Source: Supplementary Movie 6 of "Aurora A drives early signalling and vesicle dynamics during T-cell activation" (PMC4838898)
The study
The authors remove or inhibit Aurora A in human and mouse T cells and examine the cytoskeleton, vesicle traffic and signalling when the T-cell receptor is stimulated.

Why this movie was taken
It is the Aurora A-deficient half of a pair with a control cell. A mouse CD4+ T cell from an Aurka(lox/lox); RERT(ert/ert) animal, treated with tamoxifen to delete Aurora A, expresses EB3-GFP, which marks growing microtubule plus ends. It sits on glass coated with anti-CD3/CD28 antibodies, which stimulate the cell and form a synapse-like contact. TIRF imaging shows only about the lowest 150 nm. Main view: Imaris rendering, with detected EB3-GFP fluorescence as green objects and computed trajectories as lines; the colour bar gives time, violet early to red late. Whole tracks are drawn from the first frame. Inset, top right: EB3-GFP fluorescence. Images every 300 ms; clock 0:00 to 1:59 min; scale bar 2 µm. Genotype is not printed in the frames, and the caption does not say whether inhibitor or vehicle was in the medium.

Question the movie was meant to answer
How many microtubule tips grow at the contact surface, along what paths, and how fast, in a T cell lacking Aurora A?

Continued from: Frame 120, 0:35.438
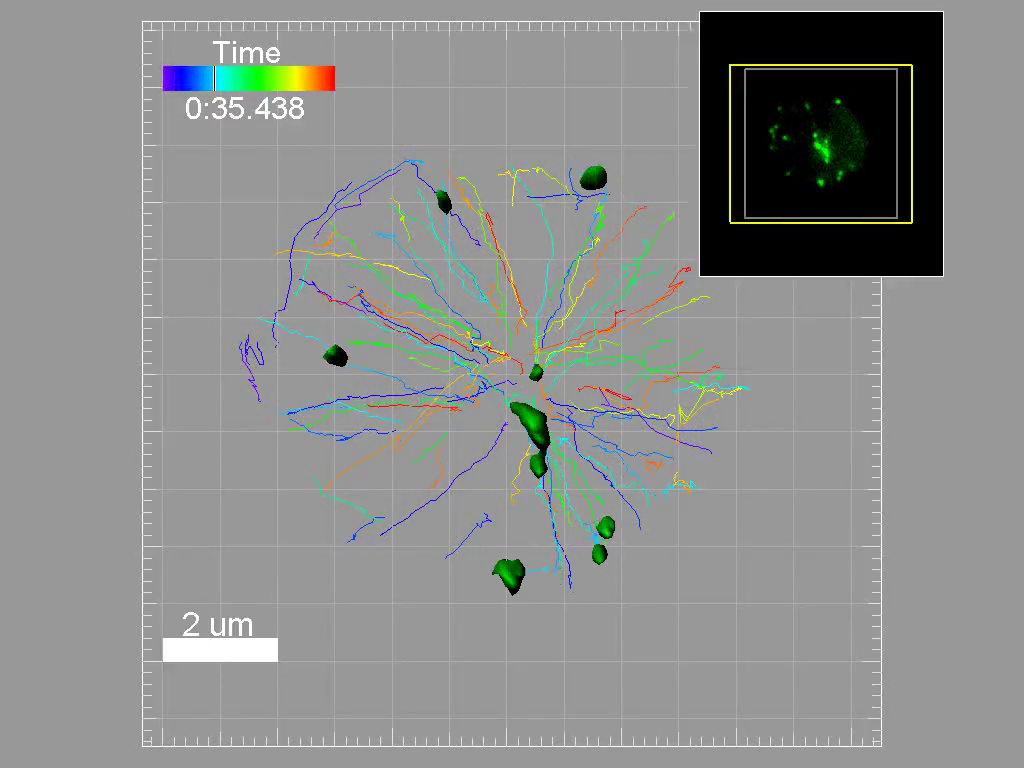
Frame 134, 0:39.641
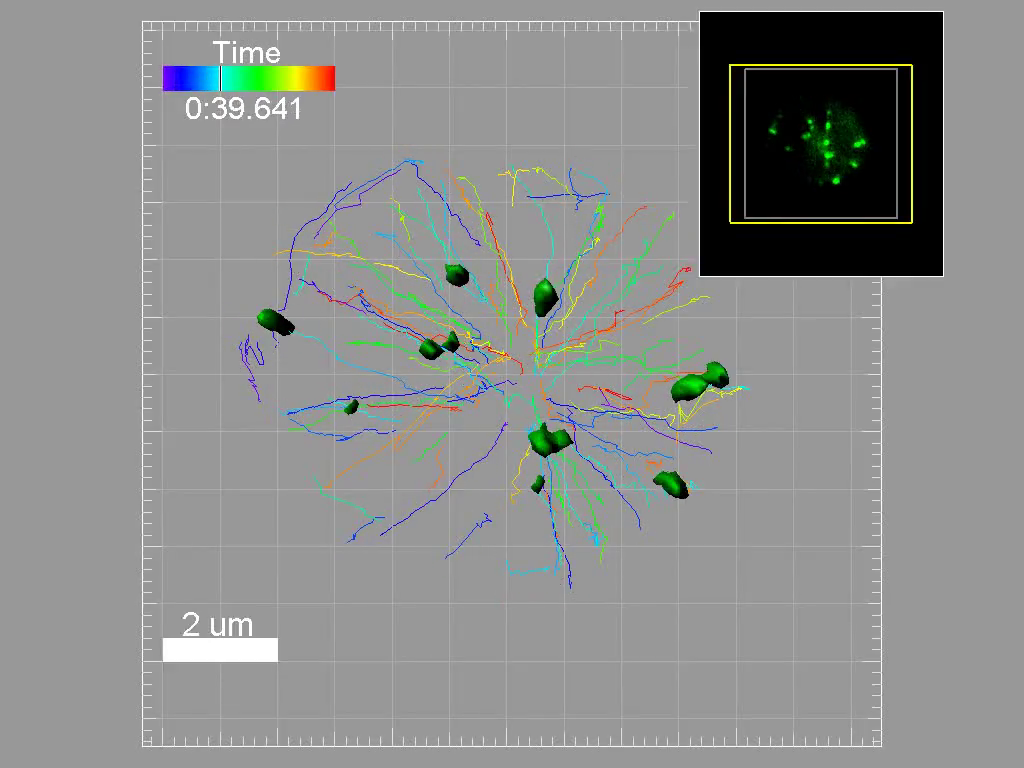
The centrosomal region is sending microtubules into several sectors in quick succession, while part of the older set at the edge finishes. The dense central EB3 signal drops out of detection by 36.0 s although the inset remains bright there, so this is a detection gap. One of its flanking tips grows away at about 0.3 µm/s; the opposite one creeps and dims. By 36.9 s a new cluster appears on another flank, moves outward at roughly 0.3 µm/s and resolves into two tips. Another cluster emerges beside the centre at 38.1 s and becomes two-lobed without advancing.

At the cell edge, five tips leave the rendering by 38.1 s, but they do not all stop: EB3 persists in the inset for at least two of them. One of these shifts about 0.9 µm sideways along the margin and then, unrendered, joins a second bright edge spot, which supports cortical guidance. A steady 0.29 µm/s tip has just reached the margin. Several spots appear away from the centre: two advance at about 0.25–0.35 µm/s, whereas peripheral spots on the far side barely move, perhaps paused or rescued ends.

Detected objects fall to about six and recover to ten, but EB3 spots in the inset stay near eighteen to twenty through that dip, so it does not show the array emptying and refilling.

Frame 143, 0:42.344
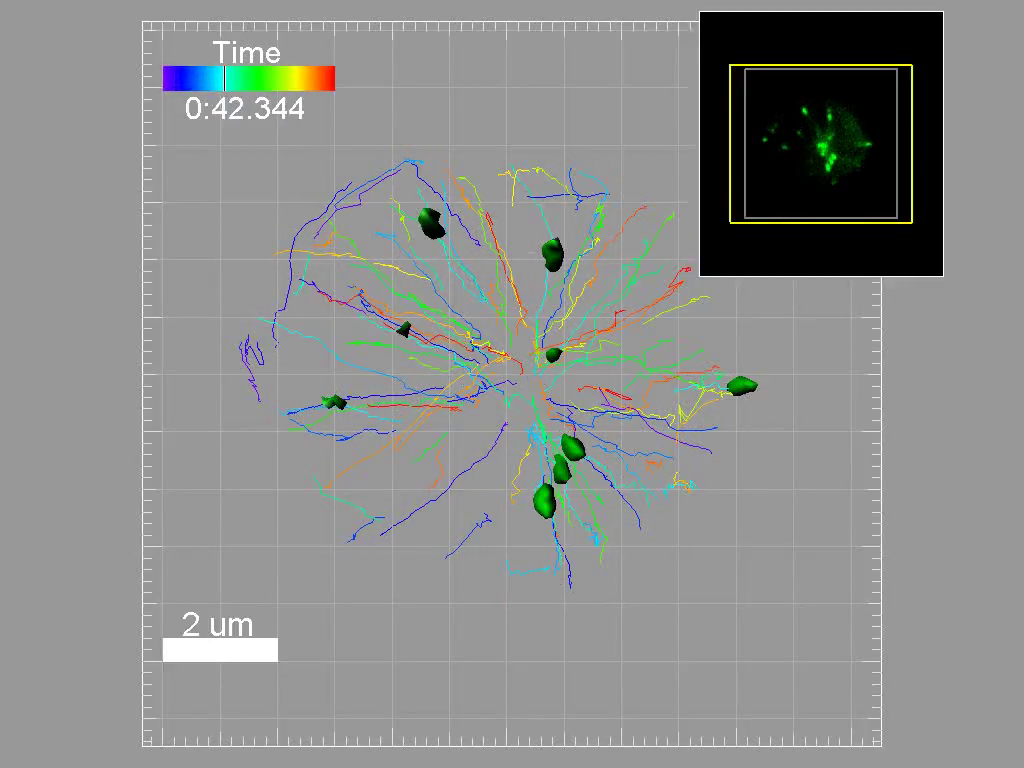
The microtubule cluster beside the centre is growing out as separate tips, while the edge keeps losing them. The two-lobed EB3 signal that had stayed put now splits, and the lobes advance at roughly 0.2 and 0.1 µm/s. This supports several young microtubules in one sector. Just ahead, a spot drops out of detection for about a second and returns almost in place, then advances, so that growth probably only dimmed. Another EB3 spot appears at the centre and moves outward slowly, shrinking as it goes.

Established radial tips are faster, at about 0.37 and 0.28 µm/s, whereas two others creep at 0.1–0.2 µm/s.

At the edge, one tip fades within a second and another dims while shifting about 0.4 µm outward, consistent with growth ending at the cortex or tips leaving the TIRF layer. On that second flank, paired spots merge, then only one remains, farther out. At least one of the spots I called possibly paused was therefore still growing.

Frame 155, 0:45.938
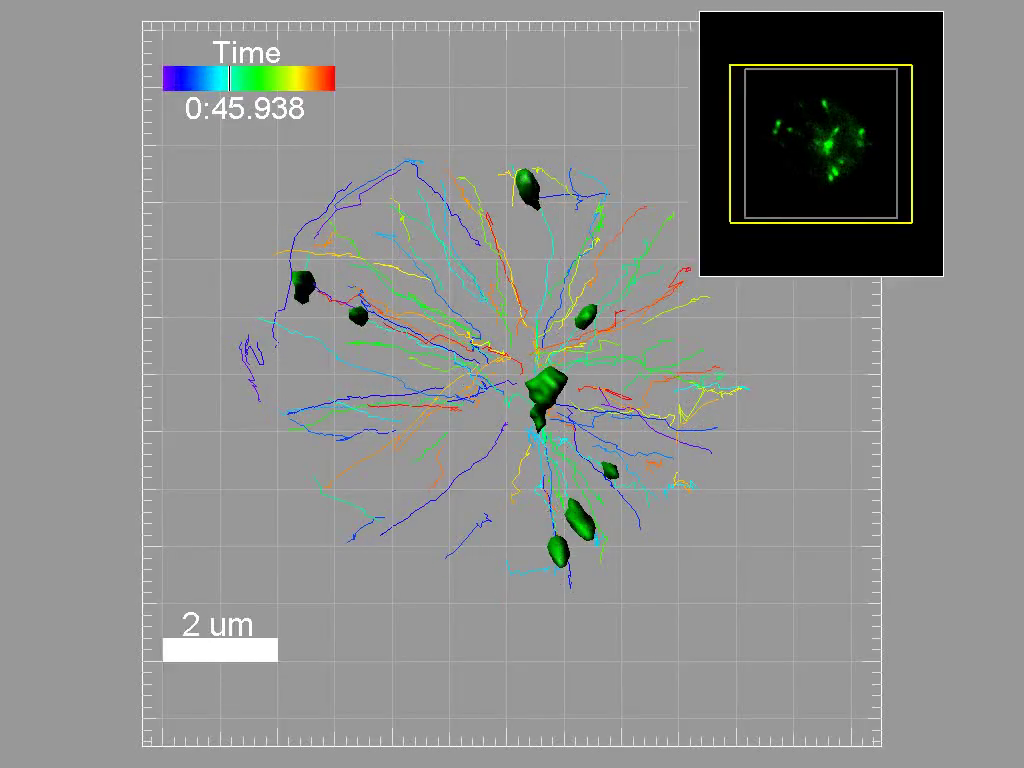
The microtubules launched beside the centrosomal region are now maturing into a fan: the three tips there keep growing at about 0.2–0.25 µm/s, and two briefly merge before parting as separate spots. Their crossing close together shows why objects in a crowded sector cannot be followed one-to-one. The central spot that had been shrinking recovers and grows outward at about 0.25 µm/s, so its dimming was not an end to growth.

Elsewhere a radial tip reaches the cell edge at about 0.35 µm/s, trailing a small fragment, perhaps a second tip behind it. Another peripheral tip fades after growing at nearly 0.3 µm/s, and two others vanish almost in place. On one of those flanks, the inset still shows unrendered EB3 near the margin. A new edge spot brightens and persists for 3 s with little advance, so a tip may hold EB3 while barely growing.

An elongated cluster enters detection at the centre in the last half-second; the inset was already bright there, so this need not be a fresh burst.

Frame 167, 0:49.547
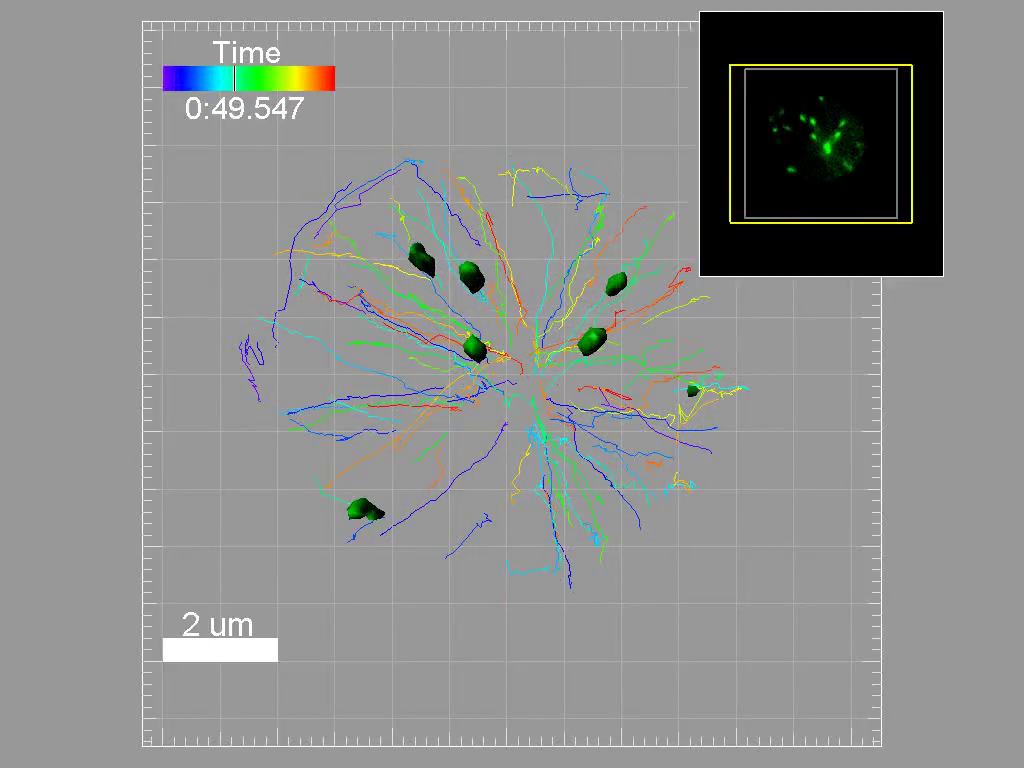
The array changes over sector by sector: the fan launched earlier finishes at the edge while younger microtubules grow on the opposite flank. Two of the fan's tips slow and lose EB3 near the periphery, in the inset too, so their growth probably ended there or they left the TIRF layer. The third runs about 1 µm at 0.3 µm/s and drops out of rendering, but faint EB3 remains in the inset.

The central cluster elongates toward one side, and part of it moves off as a compact tip at about 0.3 µm/s. This supports real outgrowth at the centre, where the inset stays bright. Another tip appears beside the centre and advances.

Across from the fan, two tips appear partway out almost together and grow in parallel at 0.2–0.25 µm/s, perhaps rescued or descending into view. A two-lobed EB3 signal also arises far from the centre.

At the margin, one tip slides about 0.6 µm sideways before leaving detection, again suggesting cortical guidance.

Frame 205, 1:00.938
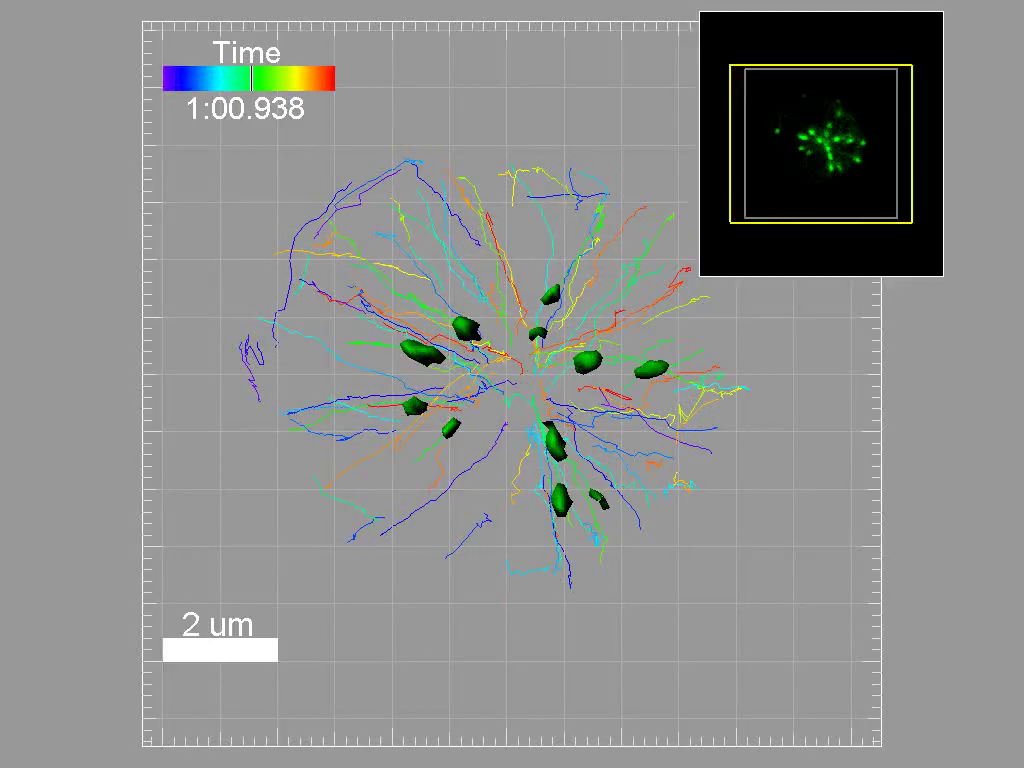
The array is now renewing itself from the centre: an older set of microtubules finishes at the periphery, and a younger set then fans out in most directions. Up to about 0:55, established tips run toward the edge, the faster ones at 0.3–0.45 µm/s, and one follower catches the tip ahead. One tip covers about 1 µm along the margin before fading. By 0:57 no rendered tip remains at the periphery, but the inset still shows several EB3 spots there, some of them bright, so only part of that older set has stopped growing or left the TIRF layer.

Meanwhile EB3 builds beside the centrosomal region. One large spot divides into two, and another cluster becomes a chain almost 2 µm long that forks at its outer end, then resolves into separate tips. This supports several microtubules growing in close succession rather than one broad tip. Other tips leave the opposite side at 0.25–0.3 µm/s, while the left-behind neighbours creep at under 0.2 µm/s.

Detected tips rise from five to eleven, all within roughly 2.5 µm of the centre, and bright EB3 signal in the inset grows at the same time, so this wave is not only an effect of detection. Outgrowth is therefore not always confined to one sector, as I suggested earlier. Without Aurora A, this centrosomal region can still launch a broad wave; how often needs the control.

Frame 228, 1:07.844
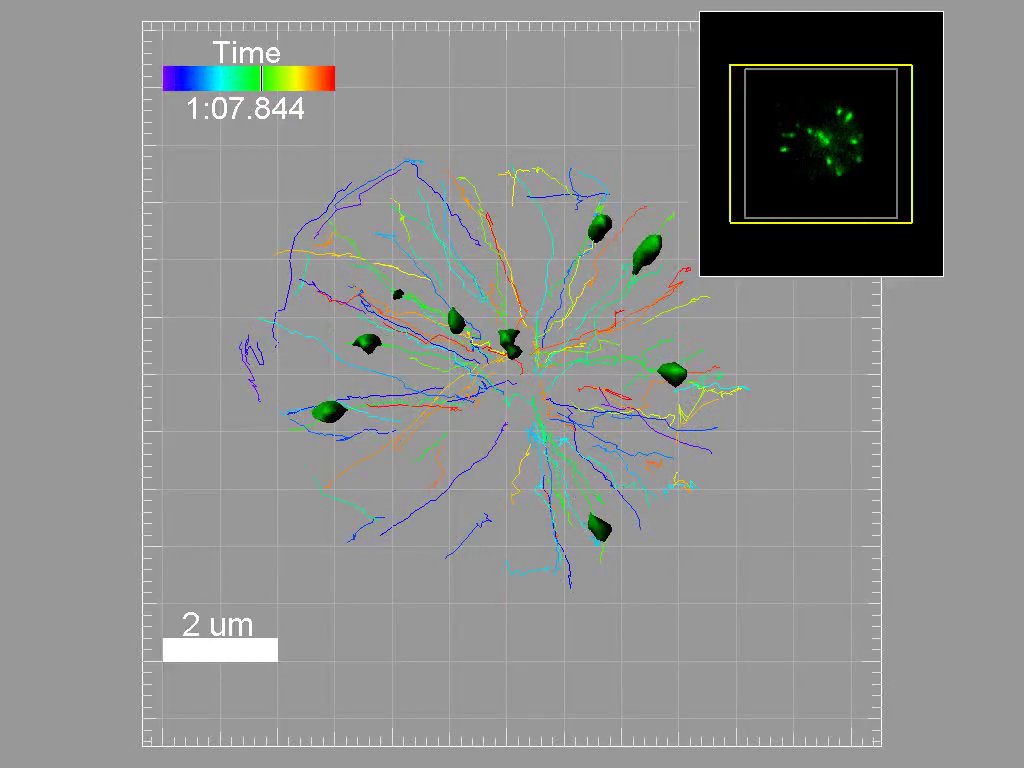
The broad wave launched earlier is reaching the outer part of the contact in step, and the centrosomal region has already begun its next outgrowth. Surviving tips travel about 1.3–1.7 µm at mostly 0.2–0.3 µm/s. One outruns its neighbours at 0.32 µm/s, then stalls near the edge, where it drops out and returns in place, so its microtubule probably paused.

Growth also ends before the margin: one tip fades after about 0.7 µm, and the leaders in two sectors are lost while followers pass or near those positions. Staggered microtubules on similar routes may thus keep a sector supplied. An elongated signal splits into two tips in file, again supporting separate microtubules; its leader then disappears. Another tip first appears partway out, through rescue or entry into view.

By 1:05.4 EB3 is detected again at the centre, which had stayed bright in the inset throughout, and one tip soon moves away while a cluster remains. The rendered count slips from eleven to nine, but the inset shows a further bright tip partway out from the centre on another flank, so this renewal reaches more sectors than the rendering suggests.

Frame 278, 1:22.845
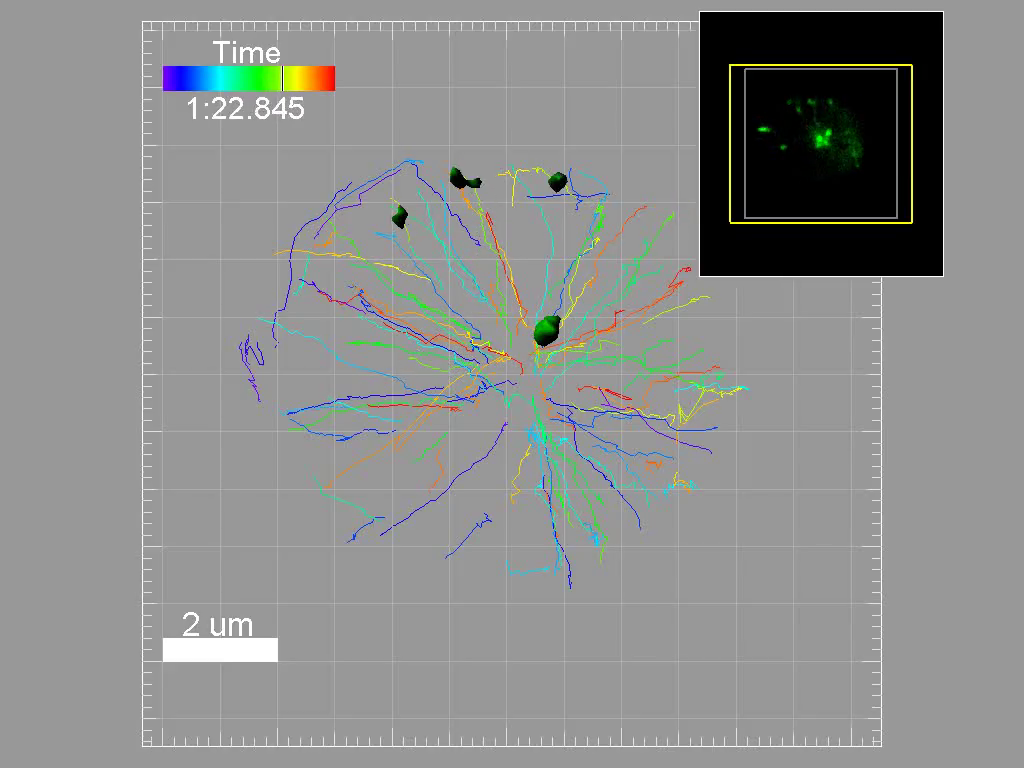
The broad wave finishes at the periphery while the centrosomal region goes on supplying new tips, although the rendering almost empties. Rendered objects fall from nine to one by 1:20.4, then recover to four, but EB3 itself does the opposite: spots in the inset rise from about thirteen to nearly twenty between 1:15 and 1:20, the centrosomal region brightens, and several unrendered tips advance in file on one flank. Growth therefore did not collapse; the tips dropped out of detection. Only in the last 2 s do inset spots fall to about twelve, and on the opposite flank distinct edge spots give way within about a second to diffuse signal, through fewer growing ends or membrane or focus leaving the TIRF layer.

Ends leave in different ways. One tip slows from about 0.2 to 0.1 µm/s, stalls at the edge and disappears; another is lost there after running at 0.3 µm/s. A third holds EB3 for over 7 s while advancing only about 0.4 µm.

One central launch reaches the edge: its elongated, lobed signal, probably several close tips, covers about 2.3 µm at 0.2 µm/s. Two others grow outward at 0.26 and 0.17 µm/s and leave the rendering less than 2 µm from the centre, before a new signal appears there.

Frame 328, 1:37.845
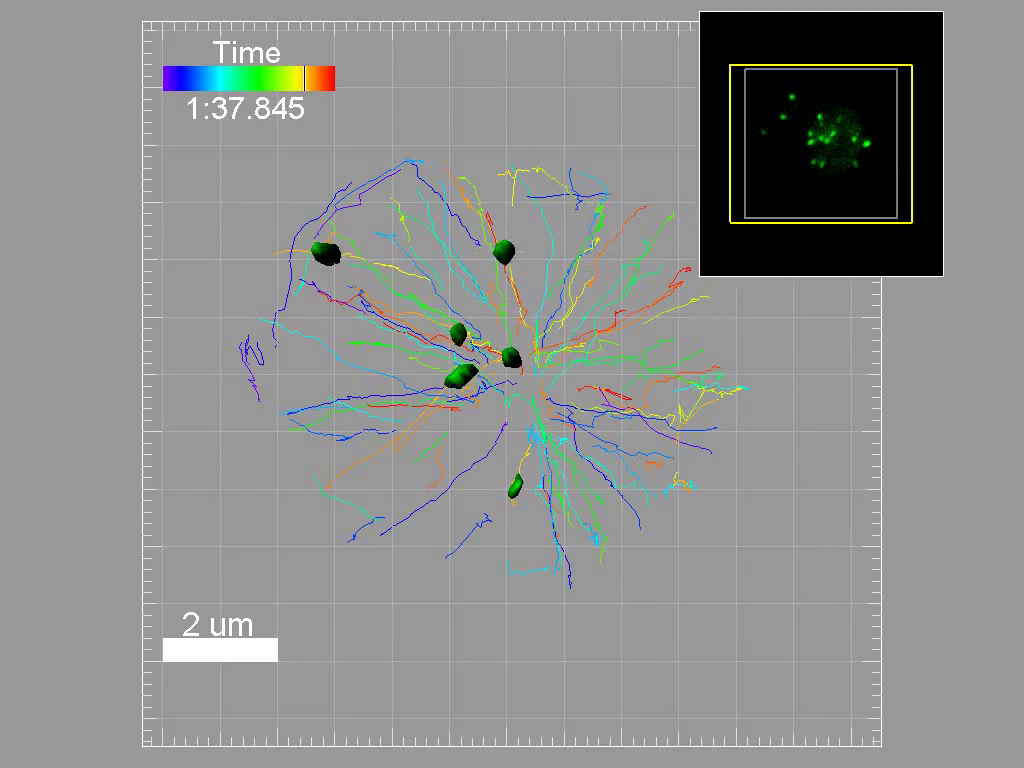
The centrosomal region sinks to its weakest EB3 signal so far, then recovers, and the array thins and refills with it. The flank that had become diffuse first regains distinct EB3 spots within about 2.5 s, so its loss was temporary. One tip there grows at 0.28, then 0.22 µm/s before vanishing. Central EB3 then falls to less than half of its 1:24 level by about 1:33, inset spots drop to about twelve, and rendered tips swing between about four and eight. By 1:37 spots are back to about fifteen. Since the signal comes back, bleaching alone cannot explain the dip; fewer tips leaving the centre, or the centre lifting from the TIRF layer, could.

From about 1:31, two tips diverge from the centrosomal region at 0.2–0.3 µm/s. One leaves the rendering after about 1.1 µm; the other keeps extending. New EB3 spots then appear beside the centre, while a neighbour creeps at roughly 0.1 µm/s, dimming and recovering. Two more tips first appear away from the centre, perhaps by rescue or entry into view, and advance.

At the edge, one spot slides about 1 µm along the margin over 12 s or more, with a pause, before EB3 is lost in the inset too. This suggests slow growth along the cortex. Another slows from 0.15 to 0.05 µm/s and leaves the rendering, yet the inset retains a strong spot there, so the current six objects undercount growing ends.

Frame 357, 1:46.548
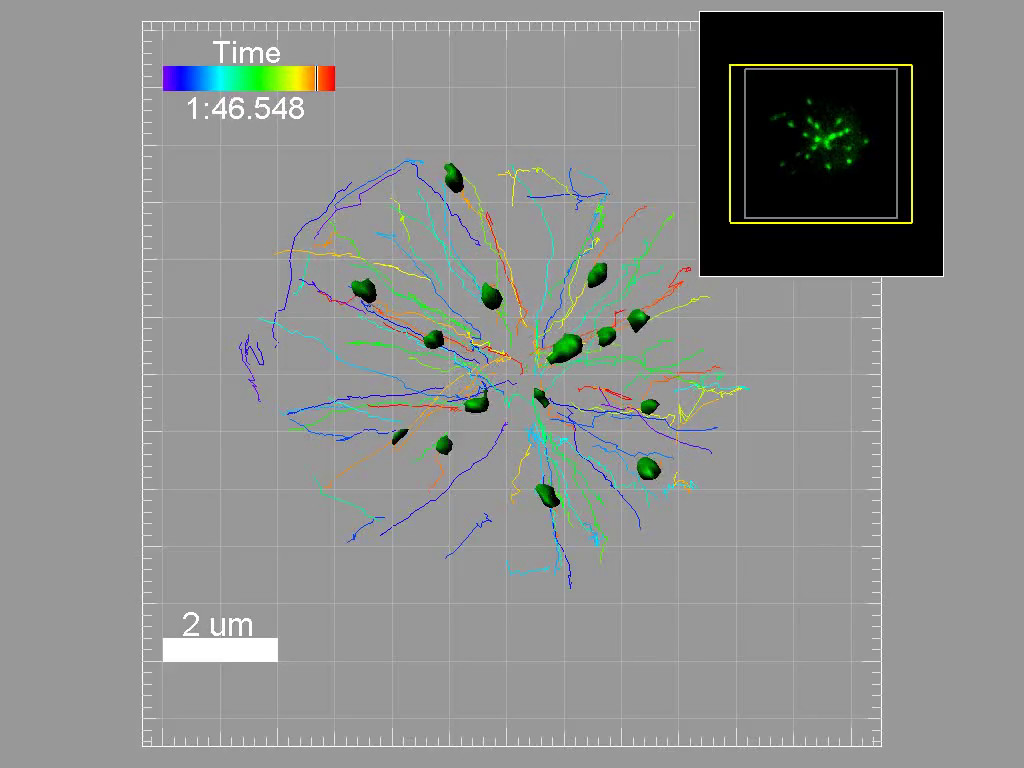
The array refills as the centrosomal region brightens again, and the rendering reaches its highest count so far, about fifteen objects against six at the start and eleven in the broad wave near 1:01. EB3 spots in the inset rise less, from about sixteen to twenty, a level they have also reached before, so much of the jump comes from existing tips crossing into detection. At the centre, EB3 becomes a two-lobed cluster, and within about 3 s a chain of three or four signals extends into one sector, probably several microtubules growing in file. At the same time, objects appear up to 2 µm or more from the centre, too far to have grown from there in 1.5 s. Some were already faint spots or streaks in the inset; others were not, so rescue or entry into the TIRF layer probably contributes.

One older tip grows about 2.6 µm at 0.36 µm/s and leaves the rendering at the edge, although faint EB3 persists there in the inset. Another runs at 0.4 µm/s, stalls and dims for about 3 s, then resumes near 0.2 µm/s, evidence of a pause without catastrophe. A slow tip, at 0.1 µm/s, is lost. Without Aurora A, a broad renewal from the centre thus recurs about 45 s after the earlier wave.

